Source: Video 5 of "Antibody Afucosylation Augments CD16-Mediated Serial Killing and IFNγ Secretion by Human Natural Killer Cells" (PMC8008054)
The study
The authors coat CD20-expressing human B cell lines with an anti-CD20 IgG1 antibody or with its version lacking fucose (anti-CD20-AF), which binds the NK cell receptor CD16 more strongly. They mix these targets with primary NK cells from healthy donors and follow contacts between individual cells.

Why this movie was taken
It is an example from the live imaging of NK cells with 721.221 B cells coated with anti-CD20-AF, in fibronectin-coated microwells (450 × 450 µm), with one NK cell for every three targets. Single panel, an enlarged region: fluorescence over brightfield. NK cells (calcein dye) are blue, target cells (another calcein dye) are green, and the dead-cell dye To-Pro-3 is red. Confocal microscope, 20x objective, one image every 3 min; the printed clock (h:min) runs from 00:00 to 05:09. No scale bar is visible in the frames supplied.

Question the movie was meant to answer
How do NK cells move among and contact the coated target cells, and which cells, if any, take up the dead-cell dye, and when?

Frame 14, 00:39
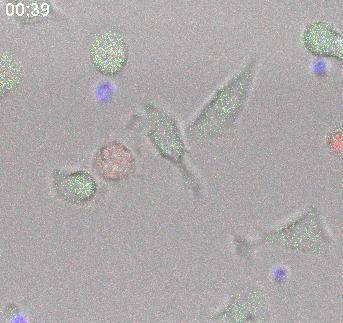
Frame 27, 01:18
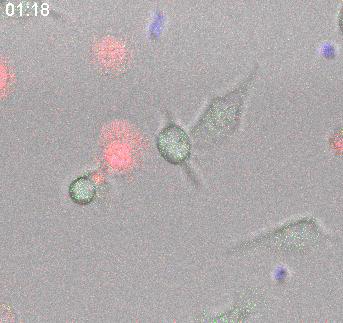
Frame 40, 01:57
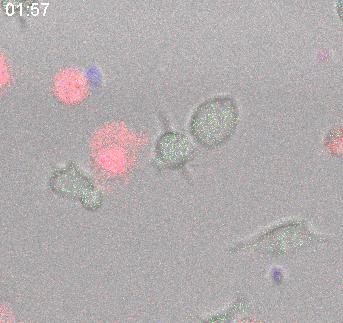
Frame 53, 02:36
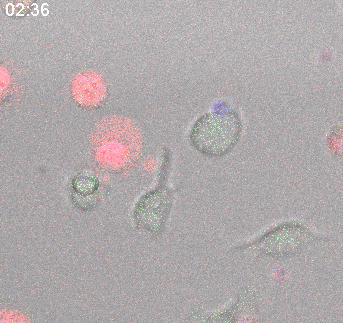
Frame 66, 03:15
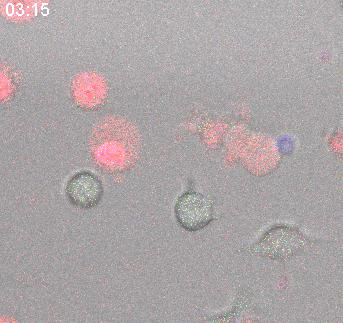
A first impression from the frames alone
One NK cell's victims die in different ways: early ones with little fragmentation, the last two by blebbing and, in the fourth, a long leaky stage before rupture. Seen: weak To-Pro-3 entry follows contact by roughly 15-18, 18-21, 27-30 and 18-21 min, but bright staining takes about 30, 30, 36-39 and 63 min. Victims 3 and 4 break into blebs before clear dye entry; victims 1 and 2 fragment little. Early leak and final rupture therefore look like separable steps, and only rupture drifts later. Known: repeated CD16 engagement can lower perforin secretion. Inference: falling perforin per hit could leave enough for granzyme delivery but not for fast lysis, moving later victims toward apoptosis. Target differences and slower death-receptor killing could also explain four events.

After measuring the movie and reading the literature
Serial killer's later victims die slower; cause untested
One natural killer cell's last two victims of four blebbed and stained more slowly than its first two, but blebbing did not follow kill order in other movies, a neighbour it was not seen to touch died the same way, and the cause of the slowing was not tested.

First, what is missing: no perforin, granule, caspase or granzyme label was imaged, so the proposed cause, less perforin per hit, cannot be tested here. What can be tested, whether blebbing follows kill order, came out negative in 0 of 5 other movies.

The observation itself holds for one NK cell with four victims. Victim 1 stains within 15-18 min of contact and sheds a lobe as it does so. Victim 2 stains after a brief touch without blebbing. Victims 3 and 4 bleb 12 and 15 min after contact. Measured red crosses a common level about 30-33, 30, 42 and 63 min after contact, and half of each plateau after about 33, 30, 57 and 69 min. Victim 4 stays weakly red for about half an hour before rupture. Leak and rupture are therefore separable in that cell.

The interpretation is not supported. A fifth target blebs, rounds, shrinks, leaks faintly, then swells and turns bright. No NK cell was seen on it; the nearest detected blue object during blebbing was 134-162 px away. It may have been touched before the movie, and a dead victim's debris lay against it, so it is one imperfect control. In Video 12 the second victim blebs and the fourth swells without obvious blebs. In Video 2 a target blebs and stays unstained for about 30 frames. In Video 1 the second kill is faster than the first.

Evidence the other way must be stated. In Videos 6 and 12, as here, the last kill is the slowest, and the paper's legend gives 51 and 66 min for Video 6 kills 3 and 5. This may be real slowing, or a stopping bias, because a slow target occupies the killer and so becomes the last. Video 12 runs fast, slow, fast, slow, which a steady decline does not predict. With two slow victims of four, both falling last has a one in six chance.

The source holds much of this. Figure 2's legend implies 48 and 66 min for kills 3 and 4 of this cell, pooled first and second kills differ little (24 and 27.3 min), and the Discussion asks whether mechanism changes between kills. Lower perforin after repeated CD16 stimulation is published. What I did not find printed is each victim's bleb and leak timing. I favour variation between targets plus stopping bias, at about 60%; the rest is split among perforin decline, a receptor switch and culture stress.

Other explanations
1. Falling perforin per hit with repeated CD16 engagement (about 15%). For: repeated CD16 activation lowers secreted perforin (Srpan abstract); last kill slowest in the main movie and Videos 6 and 12; the NK cell looks deteriorated late. Against: blebbing not tied to order (0 of 5); Video 12's third kill is fast after a slow second, and Video 1's second is faster; no granule label.

2. Switch to death-receptor killing in later kills (about 15%). For: raised in the source's Discussion; same late slowness. Against: blebbing 12-15 min after contact seems quick for death receptors (my inference); Video 12's fast third kill; no reporter.

3. Light or culture stress, or ageing of targets (about 10%, may add to the others). For: U5's late death. Against: V4 stayed spread until the NK cell arrived and blebbed 15 min later; the middle target stays unstained to the end.

4. Display, focus or bleaching artefact: unlikely (under 1%); steady background red, blebs seen in brightfield.

U5 caveat: it could have been touched before the movie or brushed at frame 6, and a red fragment from V1 lies against it at frames 25-43.

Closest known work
Nearest opened: PMC8008054 (source): same NK cell, times for kills 3 and 4, and the idea that mechanism may change between kills. Left over: bleb and leak timing per victim, and U5's death.

PMC6122987 (Srpan 2018, opened by passages): repeated CD16 activation lowers perforin secretion. Same proposed cause; the passages read do not score target death mode by kill order.

Prager 2019 (J Exp Med, switch from granzyme B to death-receptor cytotoxicity during serial killing): title seen in a reference list; a PMC id I believed to be it was not in the open collection. Not read.

PMC1828617 (serial killing by human NK cells with antibodies, abstract only): serial killing established.
PMC6092488 (granzyme and caspase reporters in single targets, abstract only): tools the test needs.

From memory only, not found by search: work classifying NK-induced apoptosis, necrosis and mixed forms.

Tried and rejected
Artefact checks (duplicates, red drift, noise): none explains the pattern.
Blebbing by kill order in five other movies: not reproduced. Lysis time by kill order: mixed, two movies with the slowest kill last, one reversed. Scored by eye; dye curves were not measured there.
My first version stressed only the movies against a trend; rechecking Videos 6 and 12 gave evidence for late slowing, now reported.
Comparisons across movies use frames, because Videos 6, 8 and 12 print 1 min per frame while the paper states 3 min.
The blue-distance measure is unreliable after about frame 91, as the NK cell fades and other specks are detected.

